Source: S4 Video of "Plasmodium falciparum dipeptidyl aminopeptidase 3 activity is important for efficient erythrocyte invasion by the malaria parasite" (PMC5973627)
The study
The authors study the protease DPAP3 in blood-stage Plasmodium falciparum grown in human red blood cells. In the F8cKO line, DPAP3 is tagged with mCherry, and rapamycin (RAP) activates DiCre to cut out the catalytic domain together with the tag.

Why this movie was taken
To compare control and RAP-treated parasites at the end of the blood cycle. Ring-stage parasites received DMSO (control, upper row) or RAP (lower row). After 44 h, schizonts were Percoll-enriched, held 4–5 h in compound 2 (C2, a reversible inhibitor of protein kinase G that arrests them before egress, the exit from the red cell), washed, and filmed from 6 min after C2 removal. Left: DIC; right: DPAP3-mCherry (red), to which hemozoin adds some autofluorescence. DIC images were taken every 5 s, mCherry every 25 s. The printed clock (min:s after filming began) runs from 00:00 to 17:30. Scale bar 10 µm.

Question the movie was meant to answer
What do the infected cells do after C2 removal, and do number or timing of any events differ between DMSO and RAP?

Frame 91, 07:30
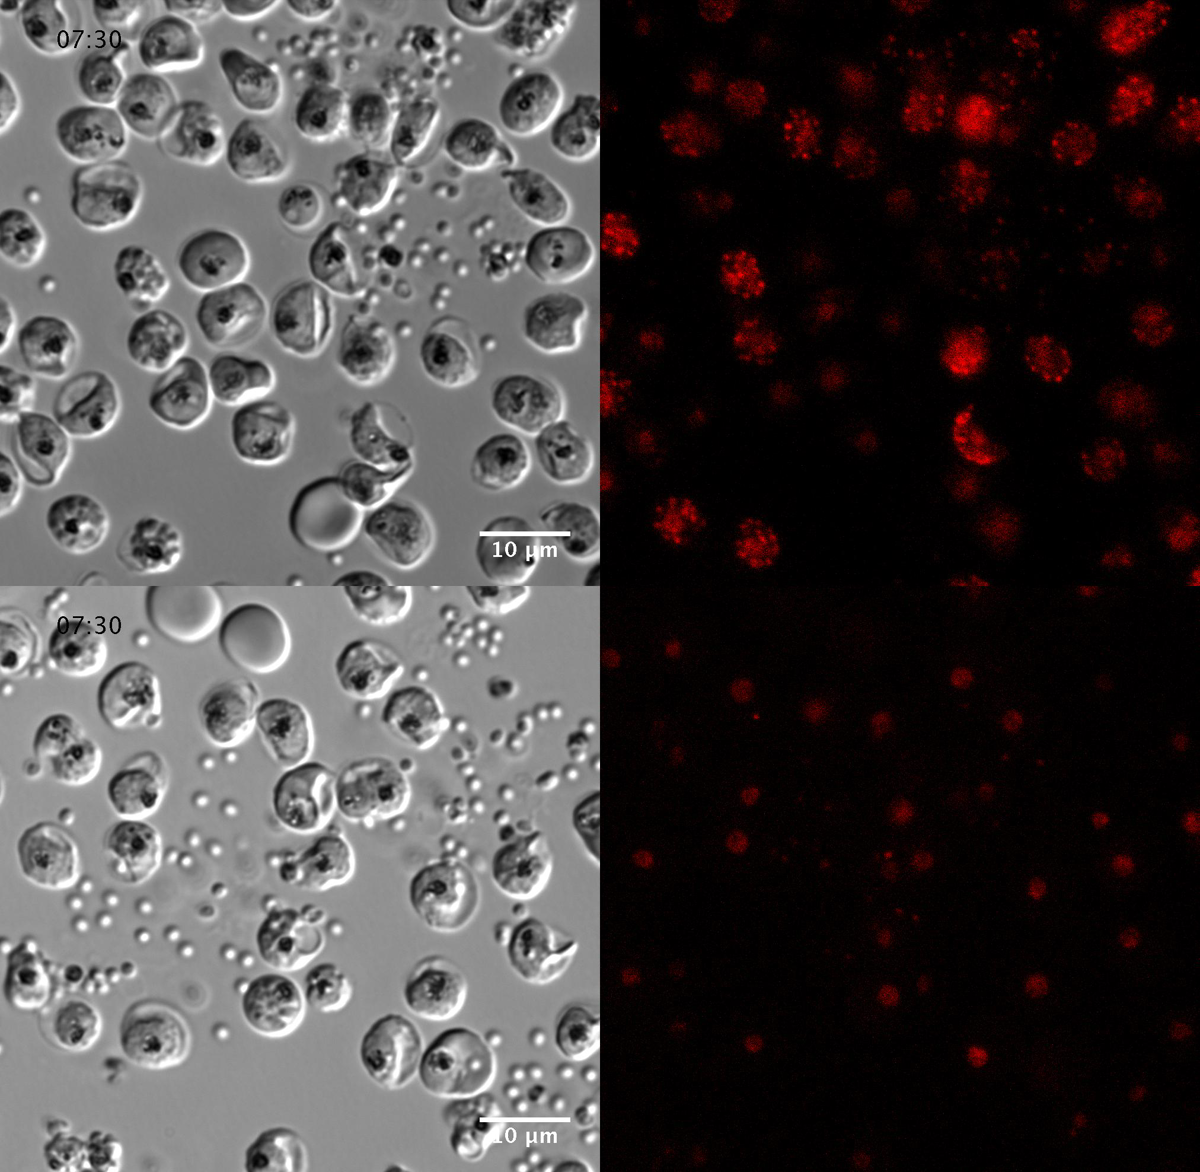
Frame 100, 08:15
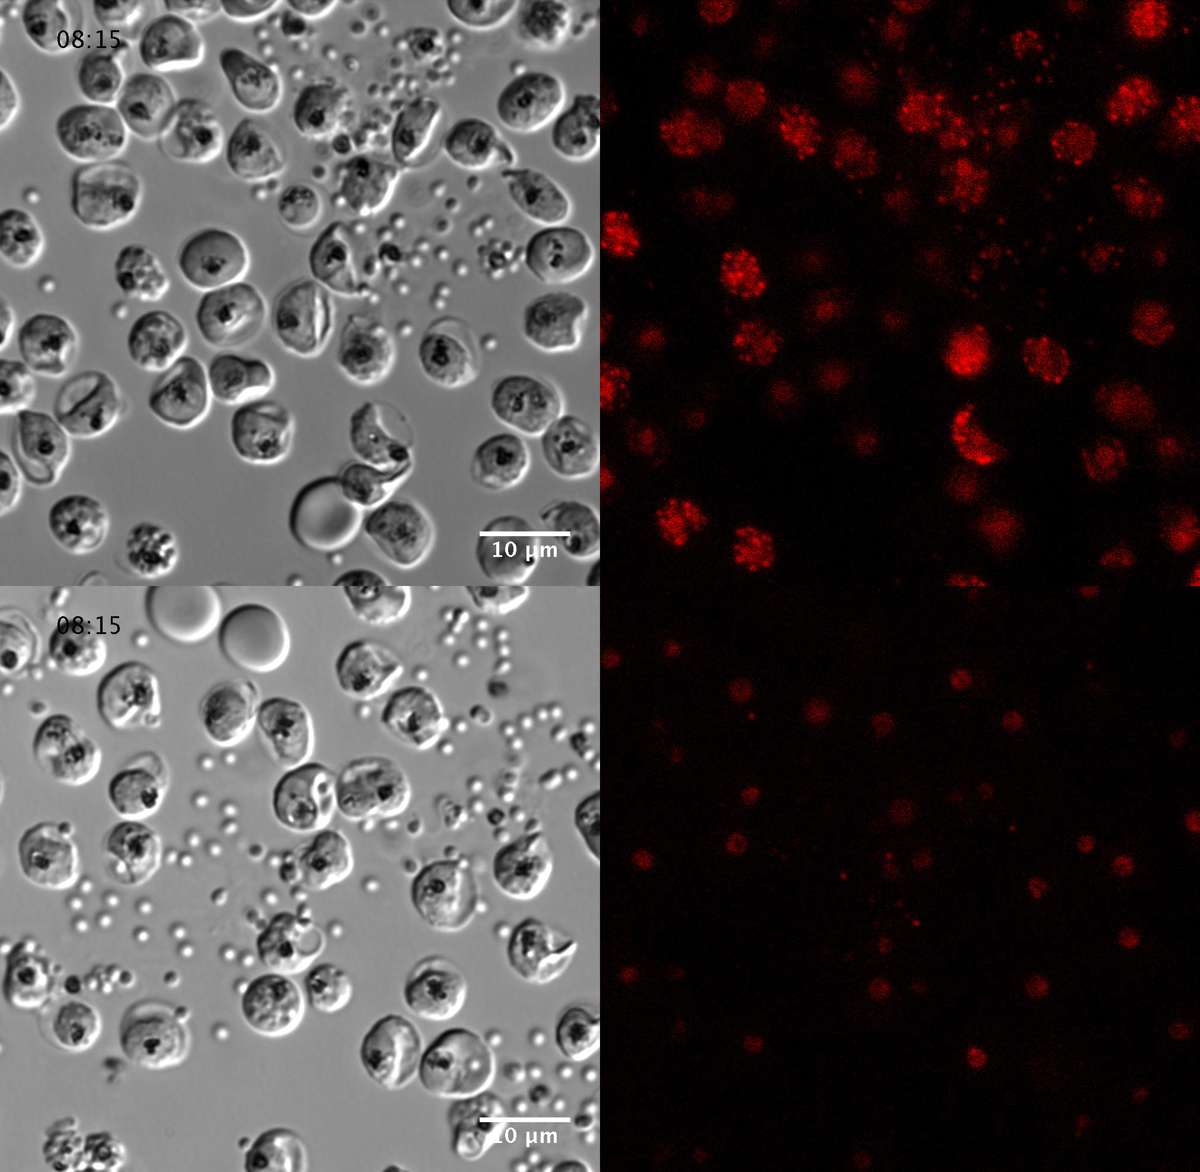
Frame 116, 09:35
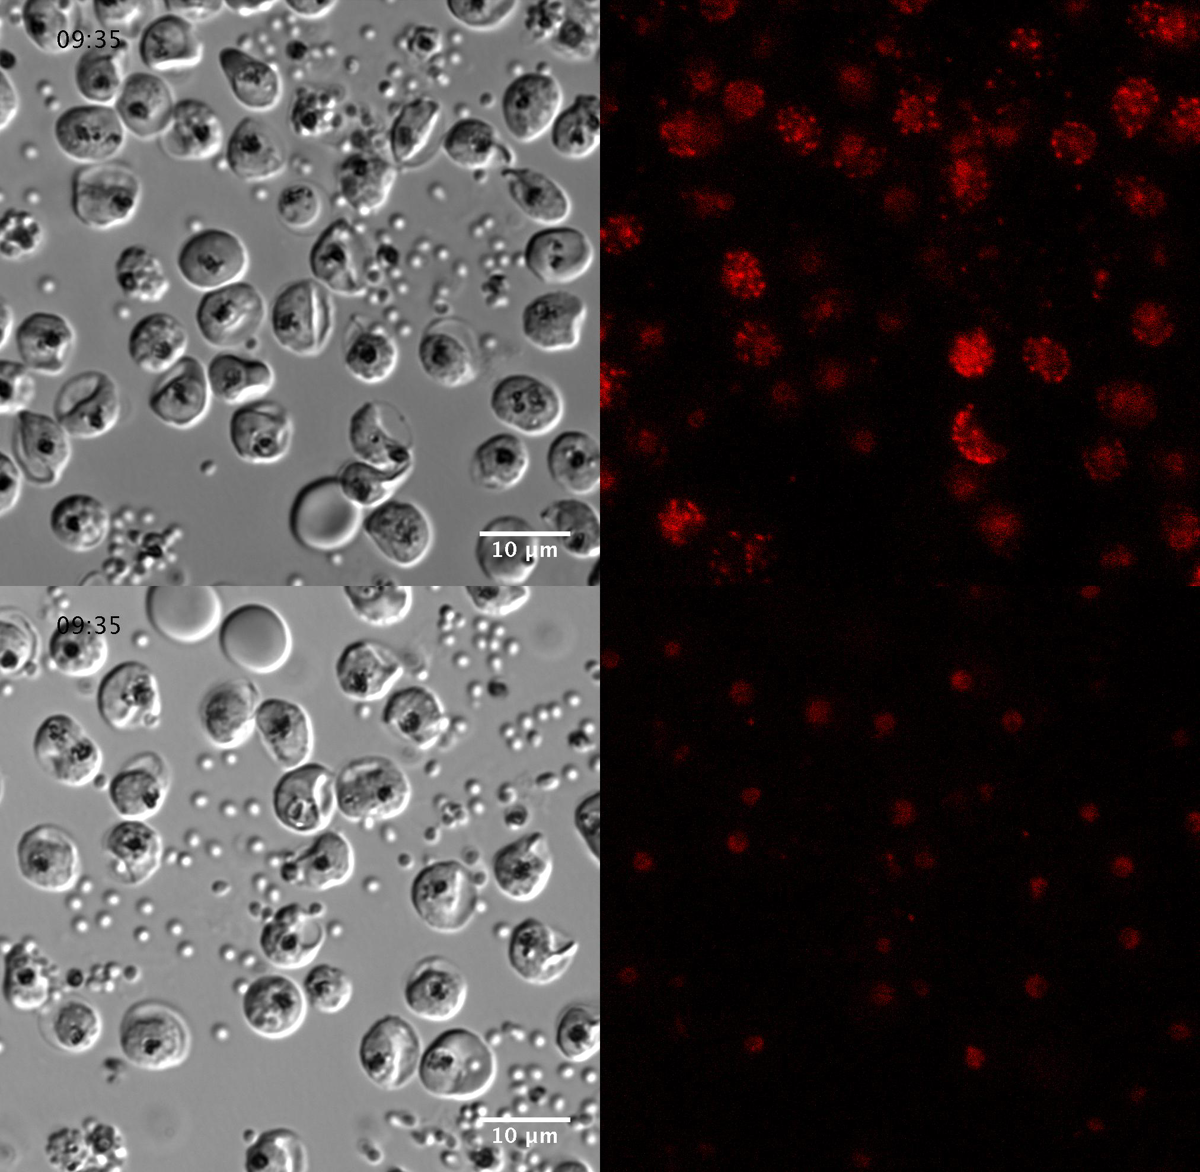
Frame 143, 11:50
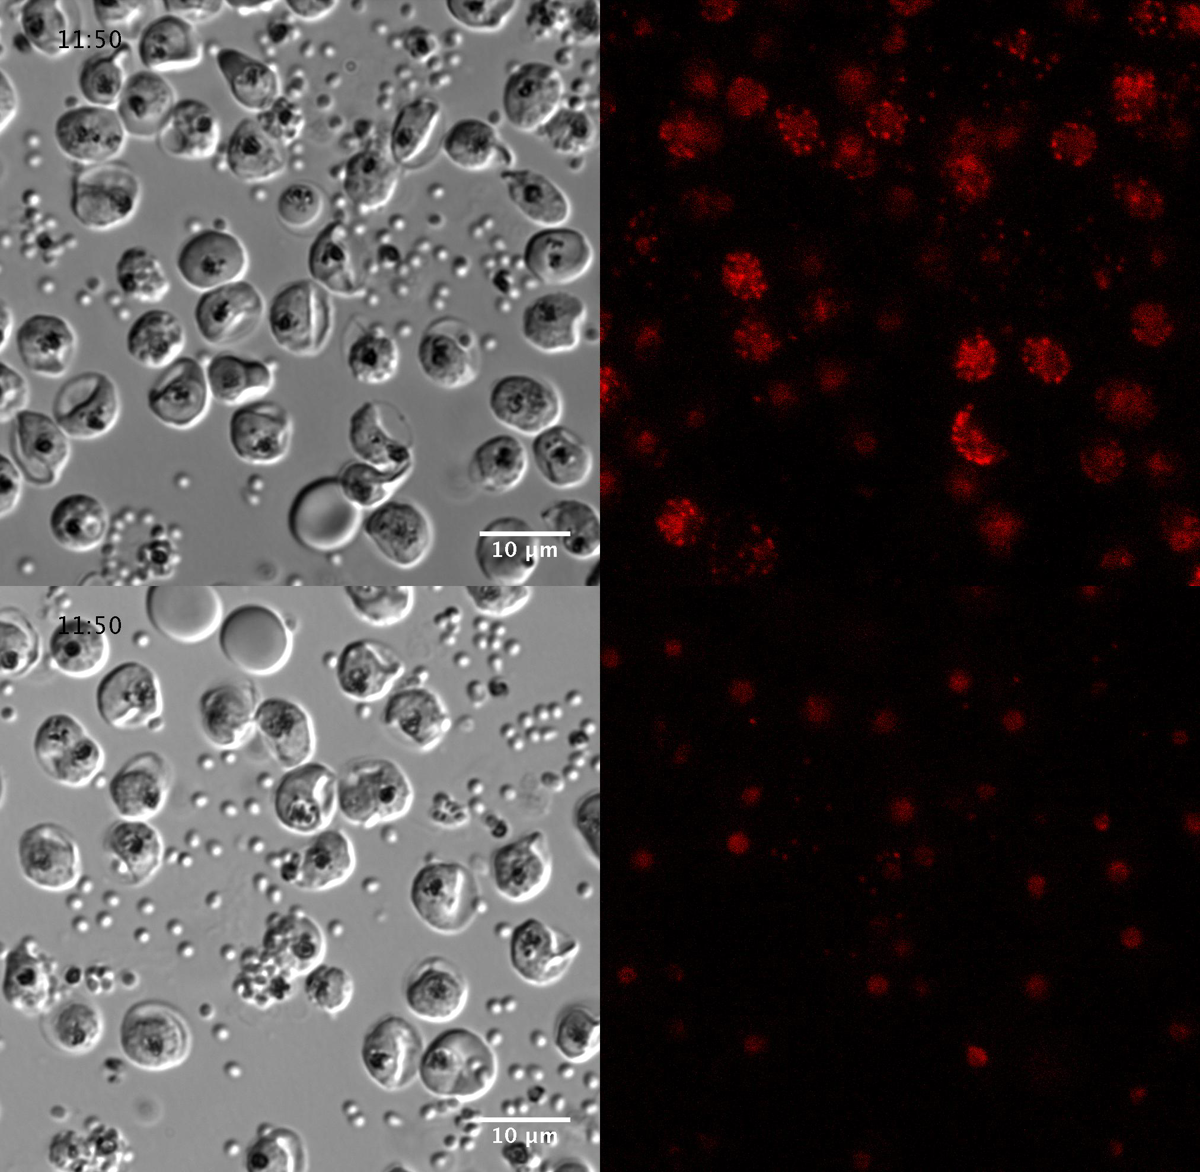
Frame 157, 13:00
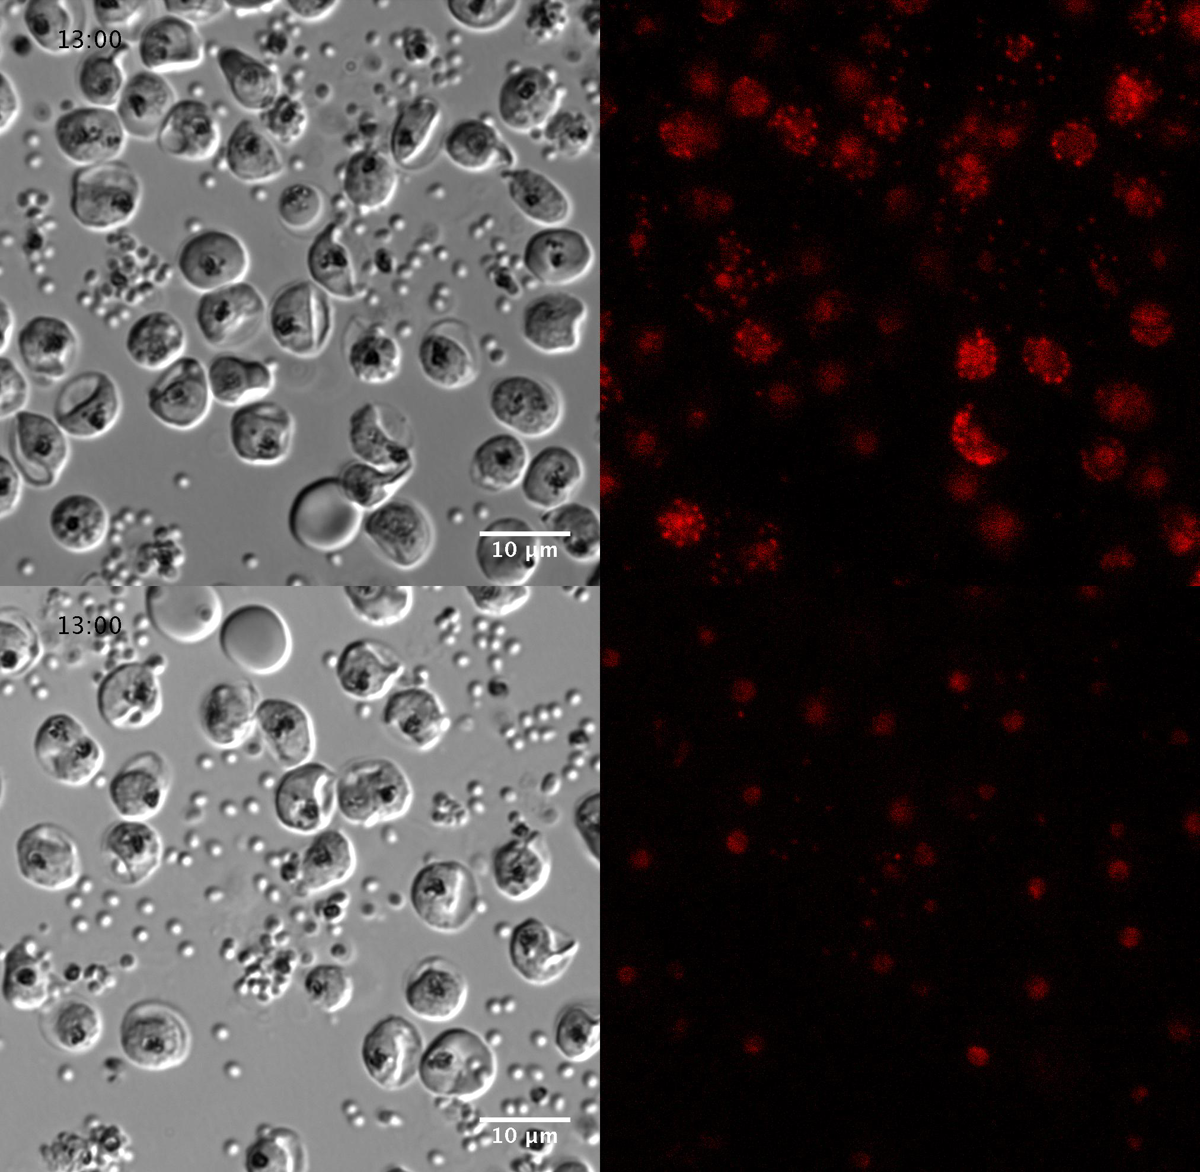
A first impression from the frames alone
DPAP3-mCherry drops while merozoites are still packed, between becoming distinct and dispersing. Seen: both schizonts hold compact bright puncta at 09:00. By 09:30 they are clearly dimmer, with fewer strong puncta, although their merozoites stay grouped in DIC until about 09:55 and 11:05. Established: vacuole breakdown precedes red cell rupture. Inference: part of DPAP3 is discharged at or just after vacuole breakdown, into the red cell lumen or through a leaky membrane, placing the protease there before merozoites leave. Caution: the whole control field looks unusually bright at 09:00, so a focus shift may exaggerate the drop.

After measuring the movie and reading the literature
Protease signal fades before the red cell bursts
In one of the two malaria-infected cells named (and in 1 of 9 measured control exits), nearly half of the protease's fluorescence disappears after the parasites become distinct but before they scatter, an event the source paper already reports, plots and points to in this very movie.

First, what could not be tested: the movie has one focal plane, no vacuole marker and no red cell leakage marker. It can show that fluorescence falls before merozoites scatter, but not that the vacuole opened, nor where the protein went.

When malaria parasites exit, the surrounding vacuole opens and the red cell bursts soon after. The first reader thought DPAP3-mCherry fades between these steps in two control cells. One of the two holds.

In the left-edge cell, merozoites become distinct at frames 107-108 and scatter at 121. The field brightens at frame 100 and dims at 110, as the reader feared. Corrected by 22 intact cells, the signal still goes from 0.96 at frame 105 to 0.55 at 115 and 0.54 at 120. The ratio 0.57 lies below all 22 intact cells over the same frames (lowest 0.67) and below all 880 overlapping intact intervals (lowest 0.64). Focus noise is nevertheless large.

The bottom cell does not hold. It bursts at frame 113, about 09:20, so its dimness at 09:30 follows bursting; the 11:05 time is wrong. Its last value before bursting, 0.83, lies within the intact range.

Across nine control exits measured, only the left-edge cell falls clearly before bursting. A second, which stays grouped for about 35 s, reaches 0.77, which is suggestive only. Five show no fall in their last sample, but none of those five was sampled between opening and bursting. They are uninformative rather than contrary.

Other movies give mixed support. S1 falls to 0.53 while a neighbour stays at 0.92, although a body or two is already outside. S2 is weak, and S3 is saturated and matched by one neighbour.

The best explanation remains partial release of DPAP3 around vacuole breakdown. That rests mainly on the source paper: a stated 40% fall before red cell rupture, a plot with bleaching and hemozoin controls, electron microscopy placing the protein in the red cell cytosol after breakdown, and fractionation blots. Merozoites leaving focus may contribute.

Nothing is new. The S1 Video legend says the secretion is visible in S4 Video, the movie scanned here. The figures showing this experiment or its line (Figs 2, 4, 7, S3, S4, S7) and all of S1 Text were opened. An independent paper, also opened, found DPAP3 released into supernatant during egress and still present in merozoites. The observation is partly confirmed, the interpretation partly supported by this movie, and the finding is the source paper's own.

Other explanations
1. Merozoites leaving the focal plane as the vacuole opens: one plane only; brightest pixels hold 0.75 while the sum falls to 0.55, which fits either. Not excluded; likely contributor, sole cause about 10%. 
2. Field-wide focus or brightness change: real, and one intact cell fell to 0.67 in the same interval, so single-cell focus noise is large; left-edge 0.57 is still lower. Sole cause about 4%. 
3. Edge clipping: possible at 110 and 120, unlikely at 115, when the signal centre moved inward. Sole cause about 1%. 
4. Bleaching: against it, three intact neighbours were at 1.05-1.23 of their frame-90 level at frames 115-120. Under 1%. 
5. Unseen leakage through a porated red cell membrane: cannot be separated from secretion retained in the red cell. It affects the destination, not the release; the paper describes E64-arrested cells as highly porated.

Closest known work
PMC5973627 (source; opened): same tagged protein, assay, timing, conclusion and named movie. What is left as new: nothing beyond cell-by-cell numbers for S4 Video. PMC5839547 (opened, passages): DPAP3-HA persists in merozoites and is found in supernatant released during egress; no live timing against vacuole breakdown in the passages read. PMC13183284 (opened, passages): live exoneme exocytosis reporter with a vacuole marker, exocytosis up to hours before egress; different cargo. PMC3649973 (search opening only, not opened): PKG-dependent discharge of SUB1 and micronemes.

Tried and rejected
Bottom cell as a second example: large loss follows rupture. Field brightening as the whole cause: corrected, fall remains. (451,193) as a firm second example: 0.77 is inside the extremes of intact cells. S3 as a quantitative repeat: saturated. RAP-row bright cell: refresh timing too coarse. My first draft called S2 a clear repeat and the interpretation fully supported by the movie; the counts do not carry that.

